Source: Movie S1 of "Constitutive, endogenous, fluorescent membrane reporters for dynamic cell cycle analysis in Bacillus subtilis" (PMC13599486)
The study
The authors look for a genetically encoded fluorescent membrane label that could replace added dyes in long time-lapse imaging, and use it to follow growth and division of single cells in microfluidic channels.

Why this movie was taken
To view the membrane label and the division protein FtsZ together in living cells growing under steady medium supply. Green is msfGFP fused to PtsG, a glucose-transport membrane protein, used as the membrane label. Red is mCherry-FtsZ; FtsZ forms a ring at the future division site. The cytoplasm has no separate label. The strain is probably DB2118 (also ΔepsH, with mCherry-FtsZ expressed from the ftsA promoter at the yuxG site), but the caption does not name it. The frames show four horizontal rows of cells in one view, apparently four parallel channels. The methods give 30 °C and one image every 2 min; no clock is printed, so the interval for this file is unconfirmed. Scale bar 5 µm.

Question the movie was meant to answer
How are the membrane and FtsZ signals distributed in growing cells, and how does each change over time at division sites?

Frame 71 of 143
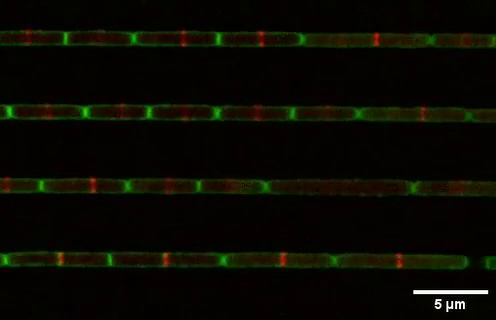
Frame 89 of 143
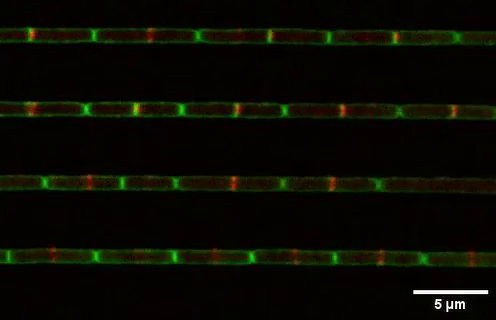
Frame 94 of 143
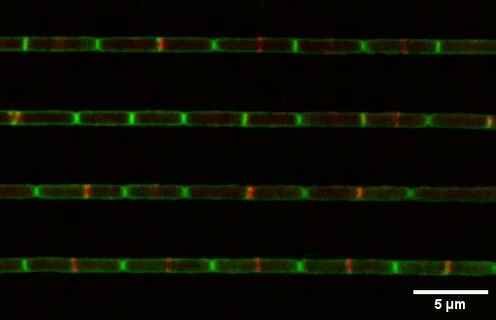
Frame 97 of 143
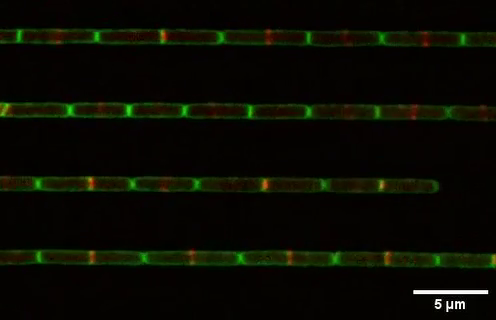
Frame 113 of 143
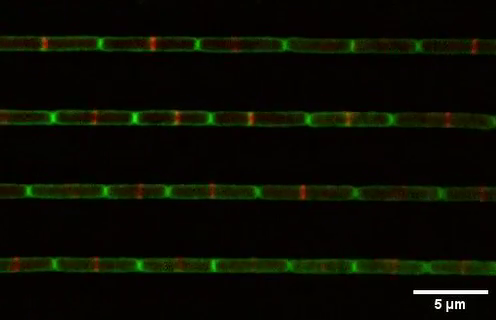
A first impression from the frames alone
A lineage keeping one pole places its ring off-centre toward the same side in three successive cycles. Seen, by estimating joint and ring positions in the close-ups: the first ring lies about 59-60% of the way from the retained left pole (frames 65-82), the next at about 56-57% (frames 89-102), and the weak late band at about 58-60% (frames 120-134). In the two completed cycles, the daughter keeping that pole is the longer one. The short sisters place rings closer to their middle. The notes report each case separately, as unequal divisions. Known: B. subtilis normally places division sites close to mid-cell. Inference: a persistent asymmetry, such as a pole-linked Min imbalance, unequal chromosome positioning or an inherited length effect, may travel with this pole. Three same-direction events in one lineage could still be chance, and the last has not divided.

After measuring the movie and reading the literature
Three off-centre rings in a row, probably chance
One of nine bacterial lineages followed for three cycles placed its division ring a little too far from the same cell end each time, but in 29 mother-daughter pairs a mother's off-centre division did not predict her daughter's, so this is most likely ordinary scatter.

Bacillus subtilis normally divides near its middle. The first reader noticed one lineage in the third channel whose ring lay too far from the same cell end in three consecutive cycles, and suggested that the asymmetry might travel with that end.

The observation holds for that one lineage. Measured from the retained pole, two septa formed at 0.592 and 0.549 of cell length; a third ring sat near 0.57 after colour correction but was weak and had not divided when the pole left view at frame 137. Position varies by only 0.002-0.004 while a septum forms, so the two completed offsets are real. The reader's ring values run slightly high because red lies about 1.2 pixels right of green in nearly every pair.

The interpretation needs offsets to be inherited, and the tests I could run came out against it. In 29 mother-daughter pairs the correlation of signed offset is -0.06 (p=0.74), and 17 of 29 fall on the same side. Two of nine three-cycle lineages are same-sided, where shuffling predicts 2.2. Pole age has no effect over 41 divisions, and in this lineage the retained pole is the newer one first and the older one later. Daughters that receive more length do not place the ring farther from the shared pole (r=0.03). The ring that made the pole was central, at 0.495.

One result argues the other way. Three same-sided offsets this large occur in 0.5-0.9% of shuffles. I discount it because the test was shaped by this lineage and rests on an undivided ring; the two completed divisions alone give p=0.20. With 29 pairs only correlations near 0.5 could be reliably detected, so weak or rare memory remains possible. Cause is untested: neither DNA nor Min proteins are labelled.

Movie S2 gave three scorable divisions, at 0.500, 0.523 and 0.526, and is too short to test three cycles. The source paper's text, Methods, supplement and Fig. S4 contain no analysis of ring position by lineage; Fig. 4C could not be opened. Off-centre vegetative division is already documented in channel-grown B. subtilis, with scatter of 0.026-0.047 (PMC6813450), against 0.035 here.

I conclude, at about 85%, that this is ordinary scatter in division-site placement that fell on one side three times. Several hundred mother-daughter pairs scored in the membrane channel would settle the rest.

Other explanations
1. Pole-age bias, such as a Min or DivIVA difference between old and new poles (about 2%). Against: over 41 divisions, position from the older pole is 0.499, SD 0.036, p=0.80. In this lineage P is the newer pole in cycle 1 and the older pole in cycles 2 and 3, so an age rule would have to reverse. Min itself not seen.
2. Rare memory tied to pole P, such as wall shape or chromosome position (about 5%). For: the run itself (0.5-0.9% of shuffles, post hoc). Against: the ring that made P was central (0.495), and 0 of 8 other three-cycle lineages show it. Mechanism untested.
3. Inherited length effect (about 3%). Now tested: the share of the mother's length that a daughter receives does not predict her offset away from the retained pole (n=29, r=0.03, p=0.87) or its size (r=0.08, p=0.68); 6 of 10 longer daughters place the ring away from that pole; offset size does not follow cell length (n=50, rho=0.03, p=0.84).
4. Colour misregistration or a directional bias in the channel (about 3% as full explanation). It inflates ring fractions by 0.01-0.02, but green septa remain off centre; mean position is 0.503, p=0.60 against 0.5, and offset from the shared pole is away in 14 of 29.
5. Unequal growth after the ring forms (about 2%). Cycle 2 argues against it (0.548 to 0.549); in cycle 1 the corrected fraction moves from 0.567 to 0.592, so some of that offset could arise after assembly or from over-correction.

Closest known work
Nearest: PMC6813450 (opened), B. subtilis with a membrane marker in microfluidic channels. Same: off-centre vegetative division is common (20% in slow and 50% in fast medium beyond 0.2 um), normalised SD 0.026 and 0.047; my SD of 0.035 lies between. It asks for direct time-lapse comparison of ring and septum position. Differs: no tracking of signed offset by pole or lineage in the passages I read. What is left: one three-cycle same-sided run and a null mother-daughter correlation in 29 pairs, neither strong enough to claim as new.
PMC7078482 (passages opened): same group, FtsZ in channels; plots FtsZ peak position along the cell; minD minicells form equally at new and old poles. No inheritance of small offsets in those passages.
Abstracts only, not opened: PMC7858058 (Noc and FtsZ), PMC3310732 (midcell placement without Min and Noc), PMC6137065 (old-pole ageing).

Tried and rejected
- First tracker lost fast cells in row 4; replaced by flow-predicted tracking.
- An apparent rightward bias of all rows (mean 0.510 of 54) shrank to 0.503 of 50 when positions came from green only and long multi-ring cells were dropped.
- First mean red-green shift (1.55 px, SD 6.2) contained an outlier; median is 1.23 px. It also weakens slightly with x position (r=-0.20).
- Three checks do not simply support a registration error: the cell-end edges disagree between rows, residual red at mature septa is not shifted (-0.18 px; possibly green bleed-through), and red tends to lie left of green in Movie S2. I infer registration from the constant sign regardless of pole or motion.
- Length-effect regression: null.
- Searches found no direct report of inherited division-site offset.

